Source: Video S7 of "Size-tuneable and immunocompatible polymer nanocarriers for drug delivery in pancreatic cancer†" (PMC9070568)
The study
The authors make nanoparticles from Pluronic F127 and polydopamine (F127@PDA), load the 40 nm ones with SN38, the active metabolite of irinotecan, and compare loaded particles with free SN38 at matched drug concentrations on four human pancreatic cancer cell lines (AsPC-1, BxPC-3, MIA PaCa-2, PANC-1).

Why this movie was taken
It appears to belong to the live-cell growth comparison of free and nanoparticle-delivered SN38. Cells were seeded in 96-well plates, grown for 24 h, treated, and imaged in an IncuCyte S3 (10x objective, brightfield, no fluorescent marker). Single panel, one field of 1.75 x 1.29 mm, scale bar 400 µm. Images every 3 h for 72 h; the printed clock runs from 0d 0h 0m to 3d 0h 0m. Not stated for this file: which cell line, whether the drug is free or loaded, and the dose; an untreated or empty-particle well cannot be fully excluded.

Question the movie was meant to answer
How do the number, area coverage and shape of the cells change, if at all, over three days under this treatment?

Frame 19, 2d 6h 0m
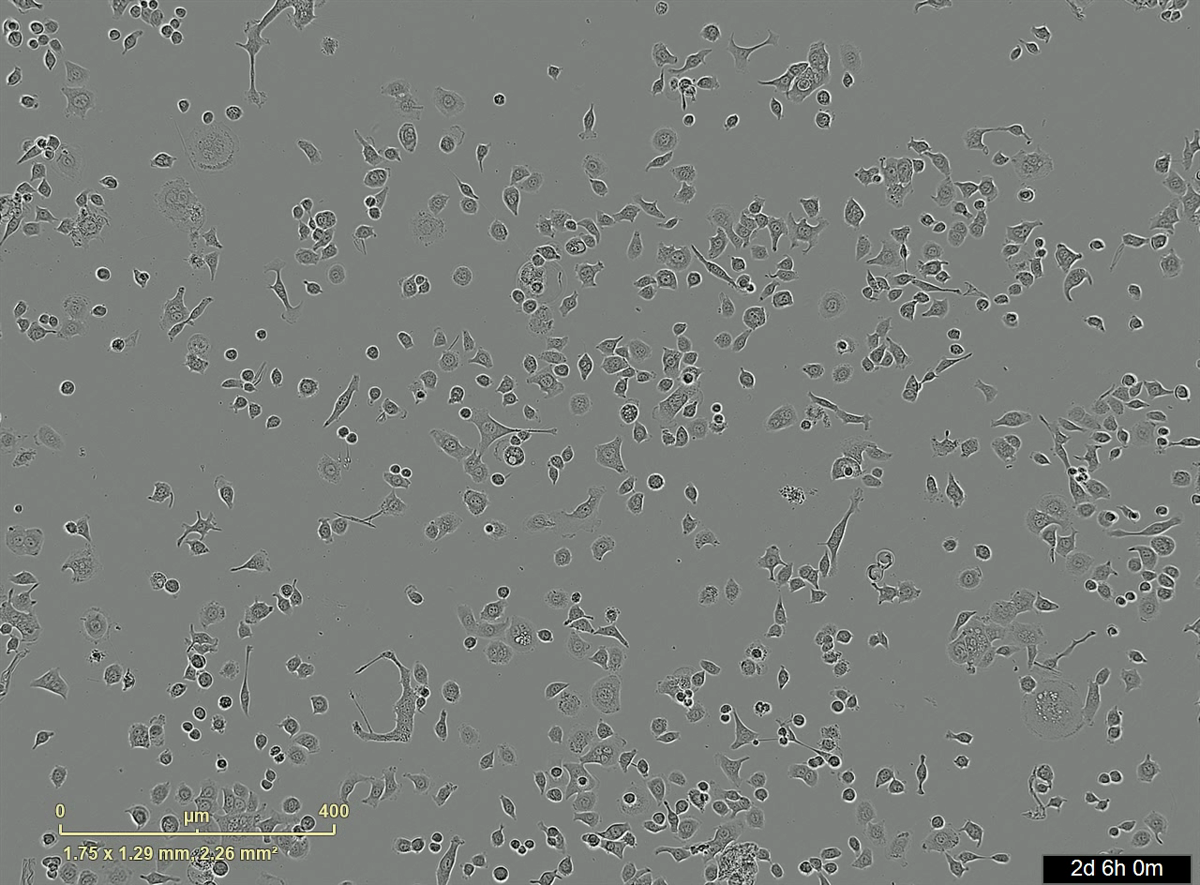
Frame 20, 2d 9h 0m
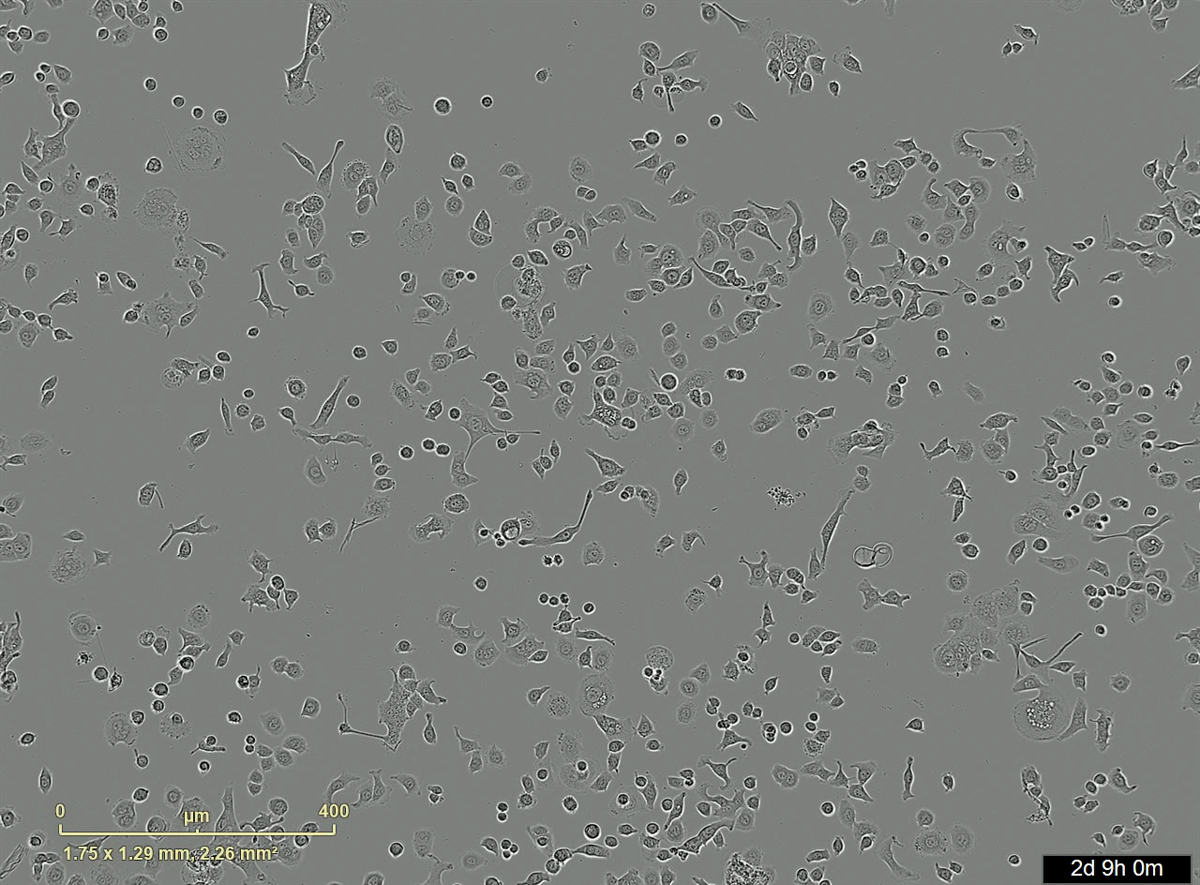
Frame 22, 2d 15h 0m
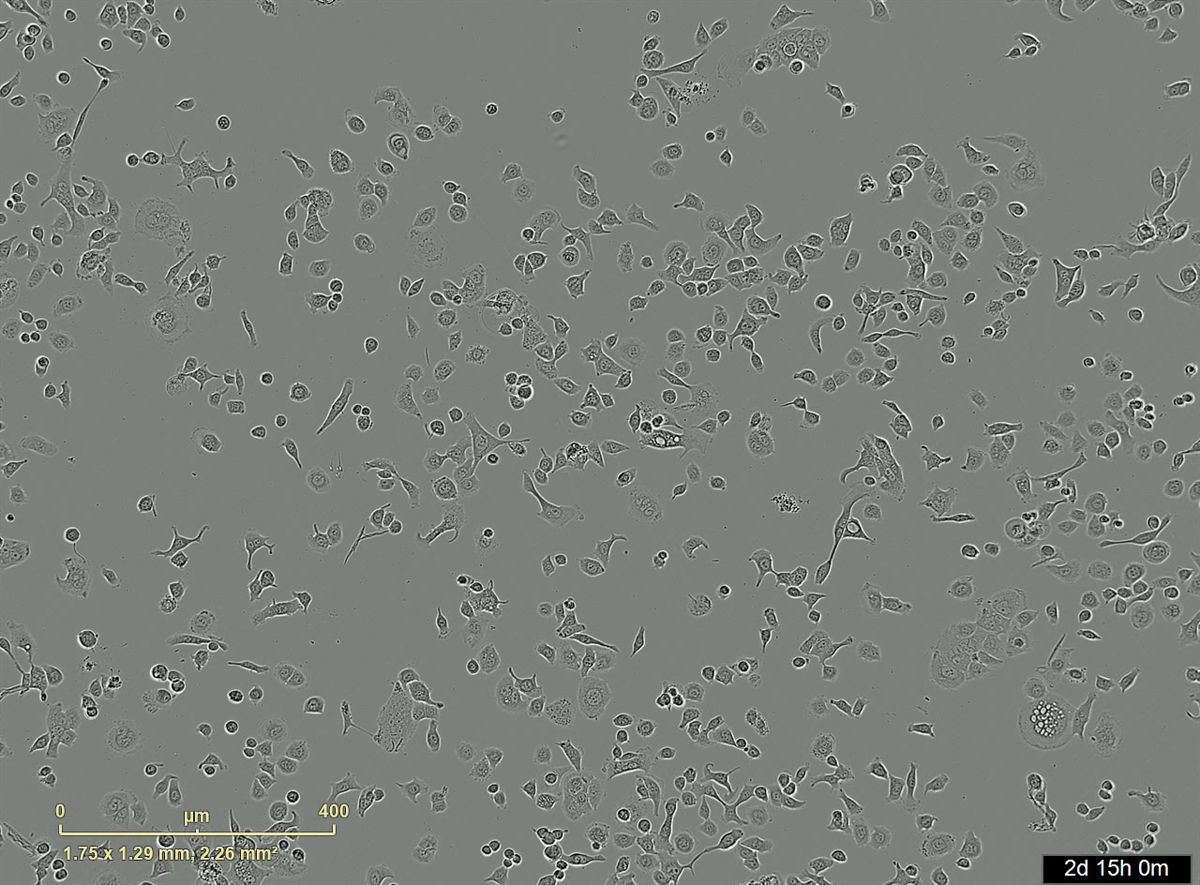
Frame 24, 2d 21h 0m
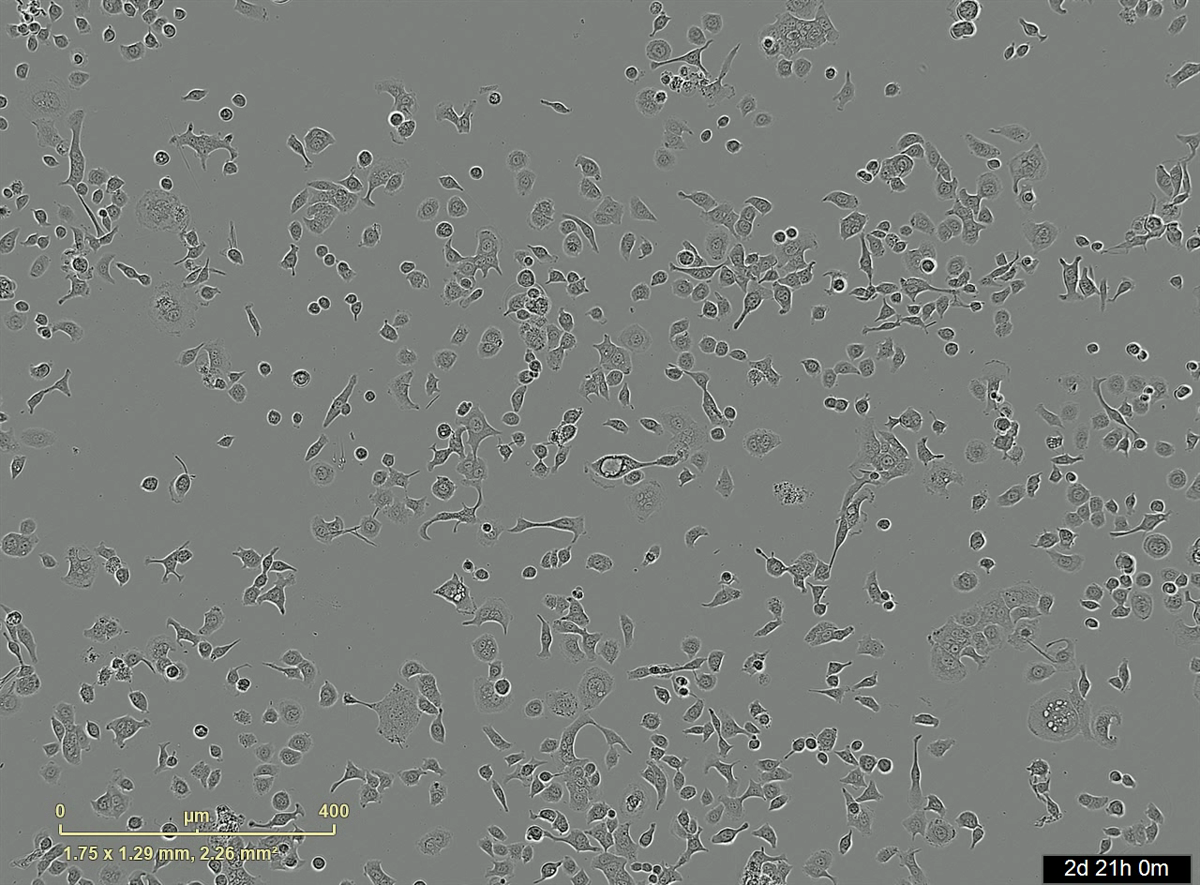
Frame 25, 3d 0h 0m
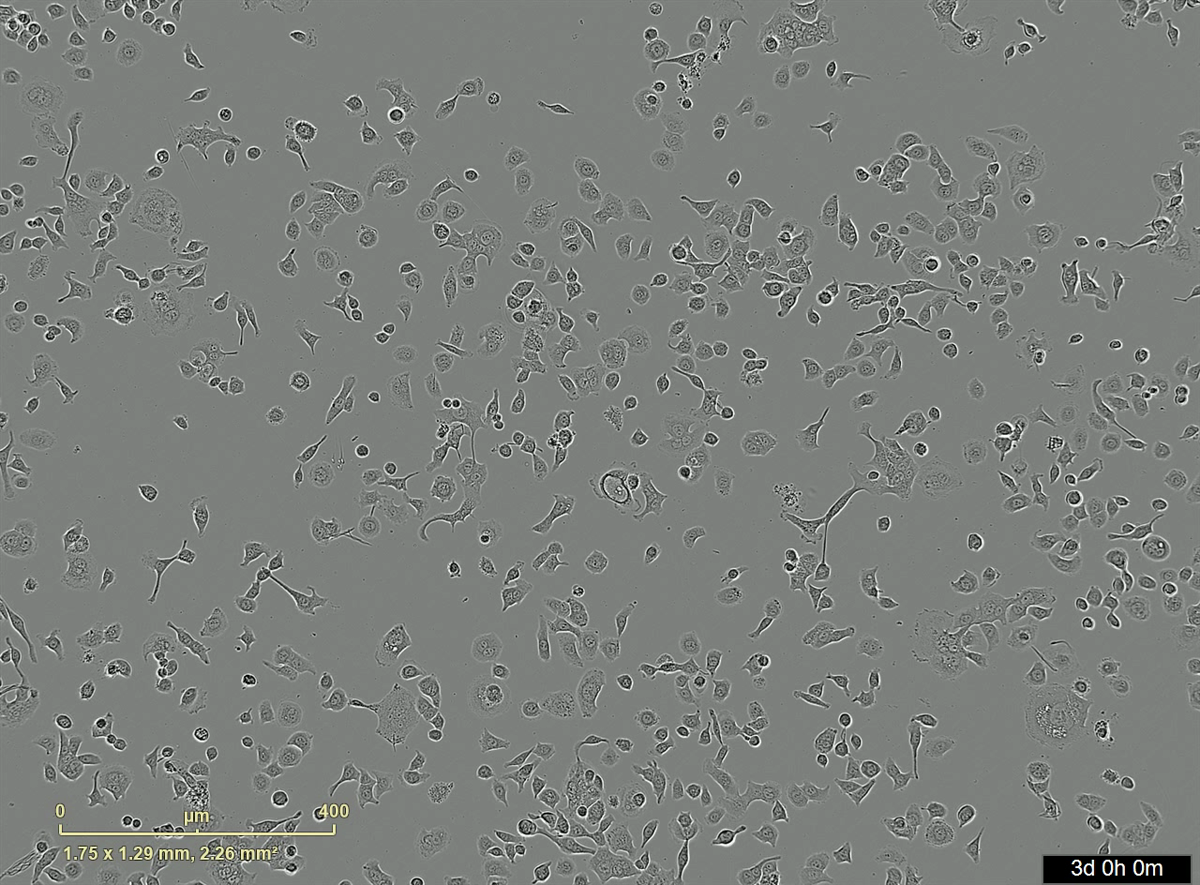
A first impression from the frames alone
One cell gathers its vacuoles into a single thick-rimmed chamber that grows to about 45 µm. Seen: the largest clear compartment measures about 14, 27, 33 and 45 µm at successive 3 h steps, while the small vacuoles dwindle. The cell withdraws its processes and curls around the chamber. Inference: the vacuoles merge and keep taking in water, the opposite outcome to the lower-right giant in the same well. Alternatively, the chamber is an entotic vacuole around a swollen or digested cell, which would fit its few granules and thick rim.

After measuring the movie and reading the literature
Cancer cells inflate one giant clear chamber
Over about nine hours one pancreatic cancer cell full of small bubbles ends up with a single clear chamber about 47 µm long; a cell in a companion movie shows compartments joining into one, while at least three other bubble-filled cells did not end this way, and the cause is untested.

What could not be tested comes first. These are unlabelled single-plane images every 3 h. No z-stack, fluid tracer, mixed-colour culture or untreated well of this line is available, so neither mechanism nor cause is established.

What is seen: between 2d 15h and 3d 0h a vacuolated mid-field cell carries one clear compartment that is larger in every frame. A closed trace of its dark rim gives lengths of 18, 30, 37 and 47 µm and area from 179 to 1095 µm2. Frames are distinct except 26, which repeats 25. The host spreads, becomes a spindle, then rounds around the chamber. Small vacuoles go 4, 8, 4, 3, so they dwindle only after frame 23.

I found four such chambers by eye, two here and two in s009. Three were seen to enlarge. In one of four, an s009 cell, septa between compartments vanish inside one outline, leaving a chamber of about 70 x 54 µm. In the finding's own cell merging is suggested, not seen. Three other vacuolated cells did not consolidate: one went from a single large vacuole to many small ones, and two stayed multi-vacuolated. The outcome is therefore one of several.

Fluid intake is an inference. Visible small vacuoles hold 1 pl or less, against gains of 6.6-8.5 pl per step if the chamber is as tall as it is wide. Height is unknown; a very flat chamber could grow by merging alone.

Engulfment is the main rival, at about 20%. Granules lie inside the frame-25 outline, and one s009 ring seems to hold a body. I put a vacuole-derived compartment inside one cell at about 65%.

Drug action is untested. One ring was present in the first s009 image, soon after dosing by an unstated interval. A possible deflation near (870,550) rests on an inferred identity. Two IncuCyte movies with no chamber noticed look like another line and were only sampled; my detector could not separate chambers from cell clusters.

The paper does not mention vacuoles in the passages searched; Fig. 7, S17 and S18, which show this experiment, plot confluence, growth and viability. The nearest work opened is the giant unilocular vacuole of detached, actin-disrupted cells including PANC-1, with methuosis related. What is left is a similar chamber in attached cells without an actin drug: a new case of a known kind, of modest interest.

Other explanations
1) Entotic or phagocytic vacuole around a swollen or digested cell (about 20%). For: bright granules inside the f25 outline; crescent hosts; in s009 the 0 h ring has a cell in or over its upper compartment at f1 and a bull's-eye body inside at f2, so 1 of 4 chambers may hold a cell. Against, for the finding: at f22 the chamber is a smooth bright vacuole among other vacuoles and no entering cell was seen. 3 h sampling could miss entry.
2) Hollow dead body or bubble on or beside the cell (about 5%). Against: it moves with the cell for 9 h, with vacuoles and cytoplasm around it. Not excluded without a z-stack.
3) Lumen between cells or fluid trapped under the cell (about 10%). For: neighbours touch at f24-f25; wide skirts. Against: a single outline encloses it at f22-f23.
4) Merging with no fluid gain: a variant inside the leading 65%, needing a very flat chamber; not excluded.
Separate from these, SN38 as the cause: untested. One septate ring is present in the first s009 image, so long exposure was not needed for that one; but wells were dosed before imaging, the interval is not stated and there is no untreated same-line well.
Reversal: untested. Near (870,550) a vacuolated cell becomes a clear sphere (about 38 µm by eye, f21) and a spread cell with a chamber of about 19 µm stands nearby at f22; the link is inferred. 0 reversals have secure identity.

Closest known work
Nearest opened: PMC11542918 (passages), giant unilocular vacuole. Same: vacuoles enlarge and merge into one giant vacuole by a macropinocytosis-like route, and PANC-1 is among the lines forming it. Differs: detached cells with an actin depolymeriser. Left as new: a similar-looking chamber in attached, spreading pancreatic cancer cells with no actin drug in the protocol, in 4 chambers over 2 movies, of unproven identity.
PMC5342458 (review, passages): methuosis macropinosomes fuse into vacuoles; vacuolization can be spontaneous or transient. Differs: no single chamber in such cells in the passages read.
Listings only, not opened: PMC7822940 (entotic vacuole pH), PMC6347595 (methuosis-like vacuoles, colorectal), PMC13500832 (pictilisib methuosis), PMC13738910 (red-cell vacuole inventory; analogous volume argument).
No direct match for SN38/camptothecin or AsPC-1 giant vacuoles; the search covers titles and abstracts only.

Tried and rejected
Inner-edge radial measure failed at f25. The rim path mis-traces s009 f15, f16 and partly f19-f20 (septate), so those are not used for growth. First ring detector returned nothing; the second found known chambers but gave more hits in s002/s003 (549 and 618 above 0.9) than in the main movie and s009 (132 and 68), mostly cell clusters and repeated peaks, so it cannot support frequency or absence. 'Small vacuoles always become one' is rejected (3 counter-cells). My earlier wording that the drug is probably not needed is withdrawn as untested.

